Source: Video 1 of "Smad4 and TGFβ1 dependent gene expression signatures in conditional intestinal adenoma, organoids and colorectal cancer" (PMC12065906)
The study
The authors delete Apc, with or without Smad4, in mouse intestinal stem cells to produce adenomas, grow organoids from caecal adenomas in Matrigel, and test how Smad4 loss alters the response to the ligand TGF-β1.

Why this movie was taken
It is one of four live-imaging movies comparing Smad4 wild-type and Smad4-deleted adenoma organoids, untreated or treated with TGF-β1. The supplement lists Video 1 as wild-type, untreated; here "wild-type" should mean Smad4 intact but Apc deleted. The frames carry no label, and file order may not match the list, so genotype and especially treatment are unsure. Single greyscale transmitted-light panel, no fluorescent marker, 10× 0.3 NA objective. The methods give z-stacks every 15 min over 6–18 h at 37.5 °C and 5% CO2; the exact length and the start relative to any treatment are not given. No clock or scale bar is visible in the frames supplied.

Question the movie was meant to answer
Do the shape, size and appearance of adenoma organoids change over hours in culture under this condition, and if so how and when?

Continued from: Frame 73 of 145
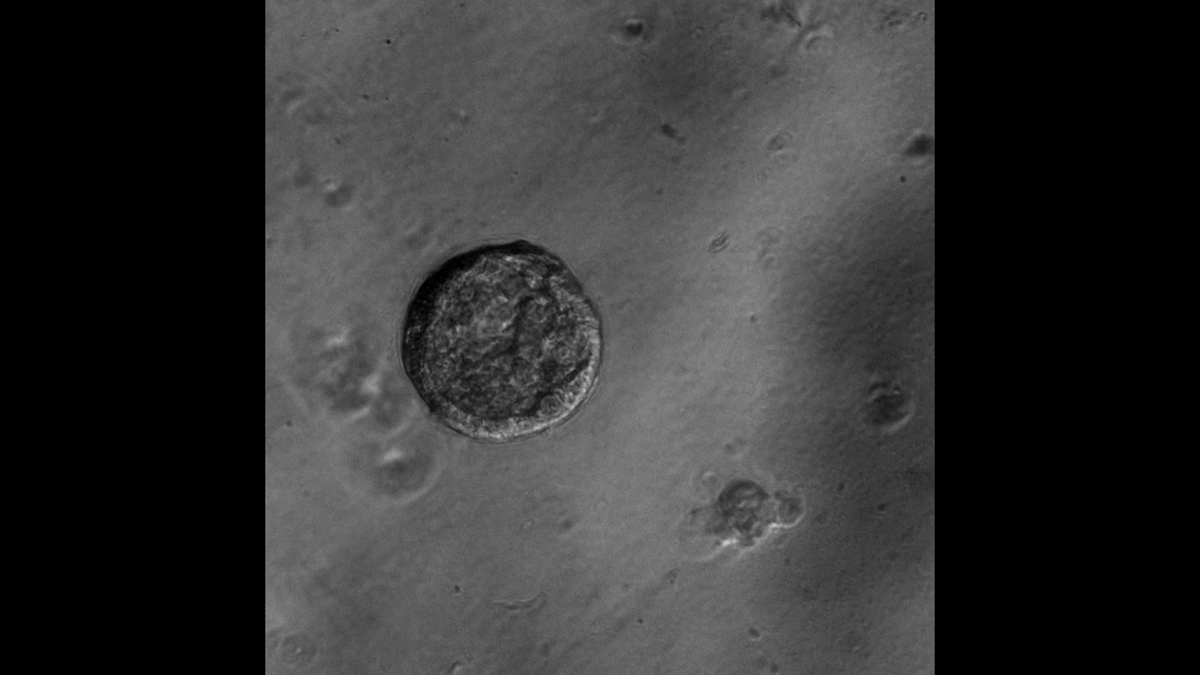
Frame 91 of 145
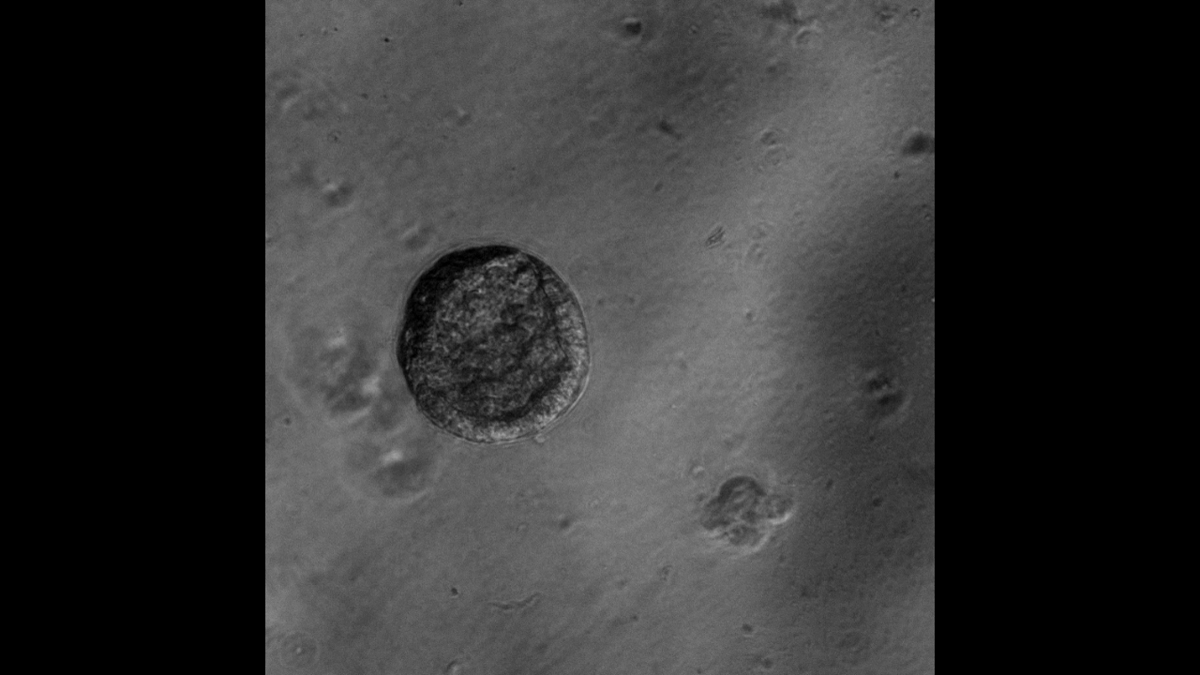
The large cyst has stopped collapsing and is consolidating as a smaller, thick-walled sac. Its profile loses a final 6–7% of its area by about frame 79 and then stays nearly constant, with no sustained refilling, so leakage and fluid secretion are probably near balance or both low. The pale epithelial band spreads up the flank away from the blurred neighbours, and its inner border becomes smoother and sharper by frames 88–91. Faint radial striations in it would fit tall, columnar cells packed side by side. Released stretch alone should not thicken a wall this much at nearly constant diameter, so cells may be redistributing, or rotation may be bringing a thicker region into section. The outer peak smooths, suggesting more even wall tension, and a tiny body appears at the basal rim by frame 82, perhaps a bleb or debris.

The smaller organoid persists as a compact, lobed cluster, gaining a pale lobe beneath its core by frame 76 while the diffuse remnants fade. This weakens my suggestion of continuing dispersal; damage remains likely, but its viability is unknown.

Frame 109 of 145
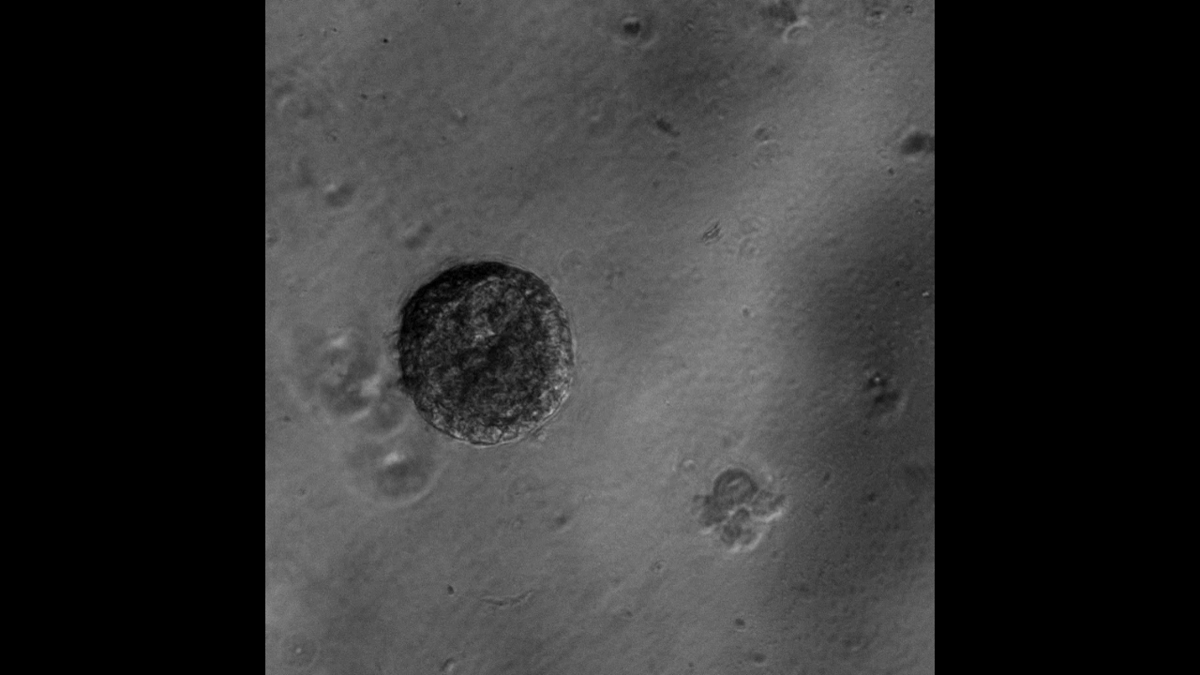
The large cyst is shrinking again after its pause and is losing its clear layered architecture. It holds its size almost unchanged to about frame 97, then loses area in small steps, ending about 16% smaller, with no single abrupt drop and no refilling. Slow seepage, fluid absorption or actomyosin squeezing fits this better than another sudden venting. The sharp inner border of the epithelium persists to frame 97, then fades, and by 106 wall and dense interior nearly merge. The lumen may be closing as folded epithelium and shed cells crowd it, although rotation or a focus change could also hide the border.

A small knob appears at 106 on the flank facing the blurred neighbours, which becomes ragged and finely fringed by 109. Cells there may be blebbing, being extruded or extending basal protrusions; Matrigel tethers stretched by the shrinking wall are another possibility. Death is unproven.

The smaller organoid stays similar in size, but clefts separate its lobes more clearly, suggesting loosening cell contacts.

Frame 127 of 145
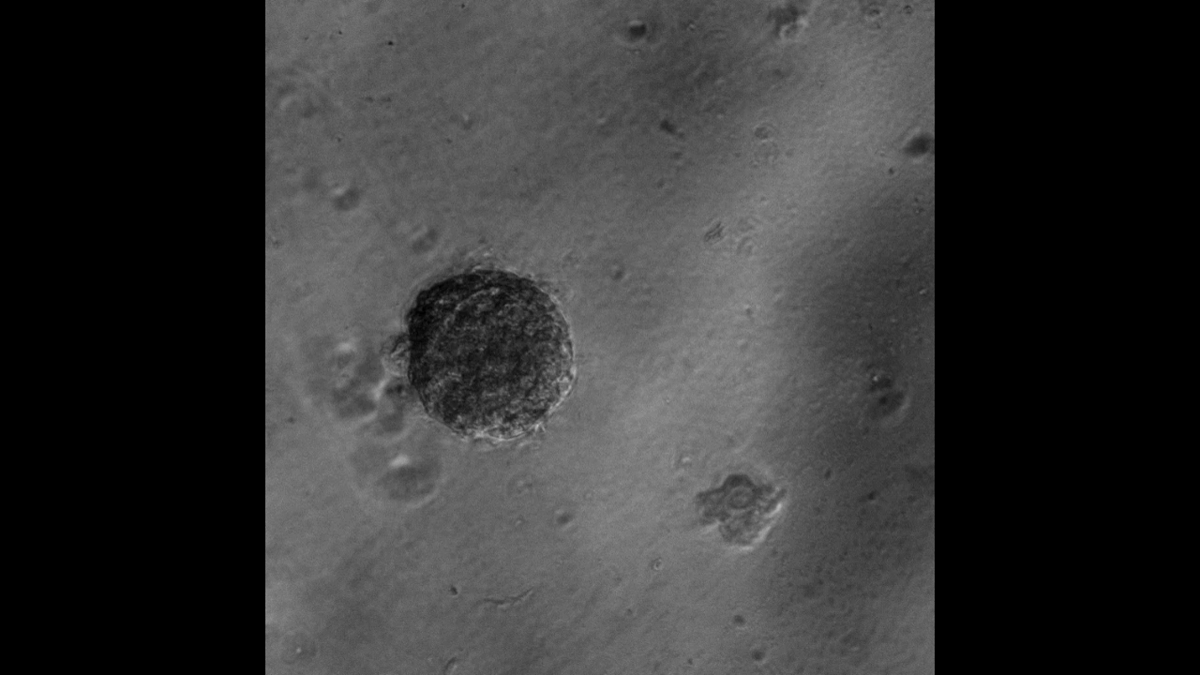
The large cyst is now disrupting its outer surface as well as losing its lumen. Its profile shrinks by another tenth or so in small steps, and the fringe once limited to the flank beside the blurred neighbours spreads. The opposite upper contour turns ragged by frame 118, tufts line much of the rim by 124, and a pale, granular tuft protrudes from the original flank and enlarges by 127. Its lumpy texture fits blebbing or cells pushed out basally better than stretched Matrigel tethers alone, though cells extending into the gel is also possible. The pale epithelial band returns briefly at 112, then merges into a uniformly dense interior, suggesting a crowded, largely closed lumen. Widespread damage now seems likelier than simple deflation, but neither death nor a TGF-β1 response can be established without a marker and known treatment.

The smaller organoid's clefts become less distinct as its lobes merge around a ring-like body, perhaps a swollen cell or vacuole. This weakens my suggestion of loosening cell contacts.

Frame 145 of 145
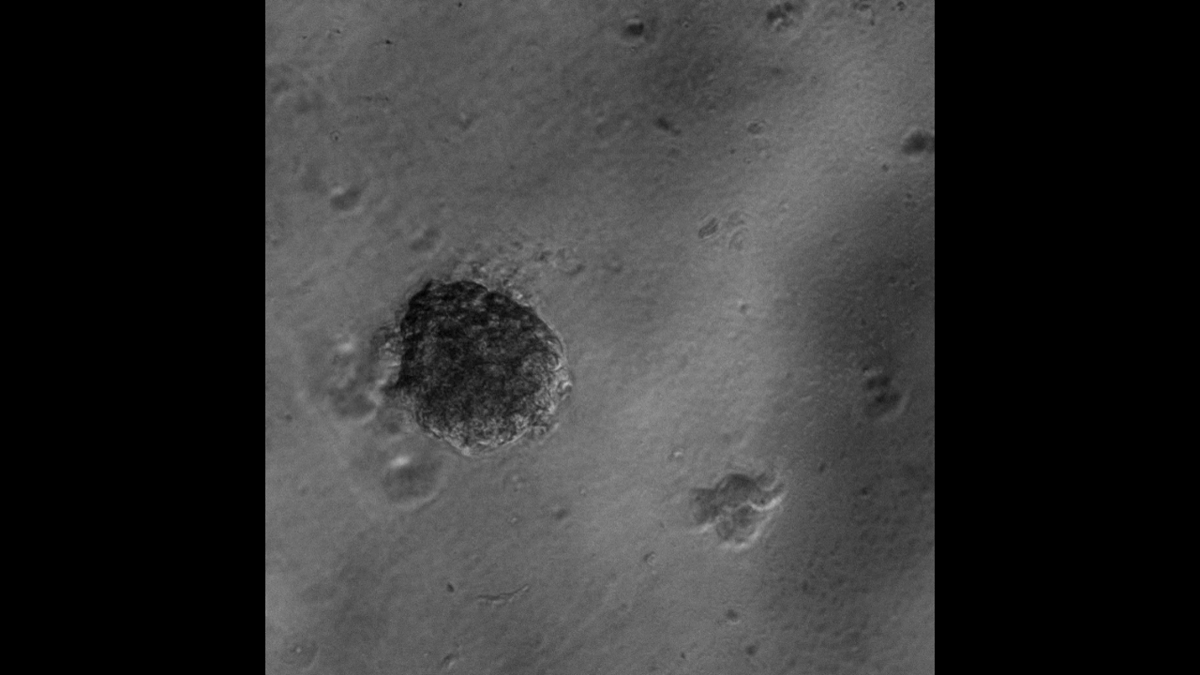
The large cyst is now losing its round, cohesive form rather than further volume. Its area changes little, but the contour stays nearly circular to about frame 136, then flattens along the upper flank facing away from the blurred neighbours and becomes angular by 142. With little lumen pressure left to round the wall, local contraction or loss of cells could shape it unevenly.

Granular material spreads from the upper rim into the Matrigel from about frame 136, as that contour draws back slightly. Detached fragments and basally extruded cells explain this better than tethers alone, and the dense interior shows no recovered lumen. Together these changes strengthen the case for epithelial breakdown, probably with cell death, but no marker confirms it. Smad4-dependent TGF-β1 signalling could produce such an outcome, as could culture or imaging stress; the unlabelled movie cannot distinguish them.

The smaller organoid loses its ring-like body from view while a deep cleft reopens between its lobes, so the apparent merging I described did not last.

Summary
Apc-deleted adenoma organoids are epithelial sacs. Ion transport probably draws water into the lumen, tight junctions retain it, and actomyosin and wall stretch oppose the pressure. The 145 frames hold 73 distinct images, three in every six frames; if each is one 15-min acquisition, the movie lasts 18 h.

The large cyst stayed sealed and swelled by about 12% in area by frame 20–25 (2.5–3 h), then abruptly lost about 17% at frame 26 (3.25 h). It held that size to frame 49 (6 h), refilled by 13% up to 61 (7.5 h), collapsed again from 62 (7.75 h) and kept shrinking to about 79 (9.75 h). Its epithelium thickened as stretch was released. After a pause to frame 97 (12 h) the border between wall and lumen faded, and from 106–109 (13.25–13.5 h) the basal surface became ragged and later shed granular material. By frame 145 it was a dense, angular mass with about 40% of its starting area.

The smaller organoid turned, contracted after frame 31 (3.75 h), and was lobed by 67 (8.25 h). Sealing and refilling seem to have failed first; cohesion followed, probably with cell death.

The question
The movie answers partly. Organoid shape, size and appearance clearly change: frames 1 and 16 show an inflated, clear cyst, 26–31 the first collapse, 49–61 the refilling, 62–79 the second collapse, 91 a thick-walled sac, and 109–145 loss of the lumen and a fraying surface. What it cannot answer is which condition caused this. TGF-β1 kills Smad4-intact intestinal organoids within a 72-h treatment in other work [PMC10427365], but collapse alone does not mark treatment here, because large cysts collapse in all four movies. In Video 3, listed as Smad4-null and untreated, two cysts swell by about 15% and then collapse at roughly 10.5 and 20 h-equivalents of neither ligand nor Smad4 is needed to explain it: the drops come near 5.25 h and 10.25 h. In Video 4 (listed as Smad4-null, treated) one collapses near 12.5 h. Video 2 (listed as wild-type, treated) is the most severe: shrinkage starts by 2 h, about three quarters of the area is gone by 5 h, and a large granular mass spills out by about 7 h. If the list is right, that is faster and more complete breakdown than in this movie, as a Smad4-dependent TGF-β1 response would predict. With only one or two large cysts clearly followed per condition, uncertain labels and no death marker, this is suggestive only; culture or light stress could underlie the shared collapse.

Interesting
The large cyst refilled once between two abrupt losses, then never again. Repeated junction rupture followed by failed secretion or resealing could explain this. I am fairly confident of the size cycle, less of the mechanism. Luminal dextran leakage, ZO-1 imaging and forskolin or CFTR inhibition would test it.

The epithelium thickened first on the side facing the smaller organoid, then spread up the other flank by frame 91 at nearly constant diameter. Cells may be regaining height or redistributing unevenly; rotation could mimic this, so confidence is moderate to low. Membrane-labelled 3D imaging with myosin inhibition would distinguish them.

The smaller organoid frayed while the large cyst was still refilling, and the cyst later shed material outward into Matrigel rather than only into its lumen. Small size alone is a weak explanation: in Video 3 one small organoid breaks up early, but two others stay compact to the end. Outward shedding is fairly clear. Caspase-3/7 dye, a polarity marker and many tracked organoids would test whether late cell loss is basal and depends on size.

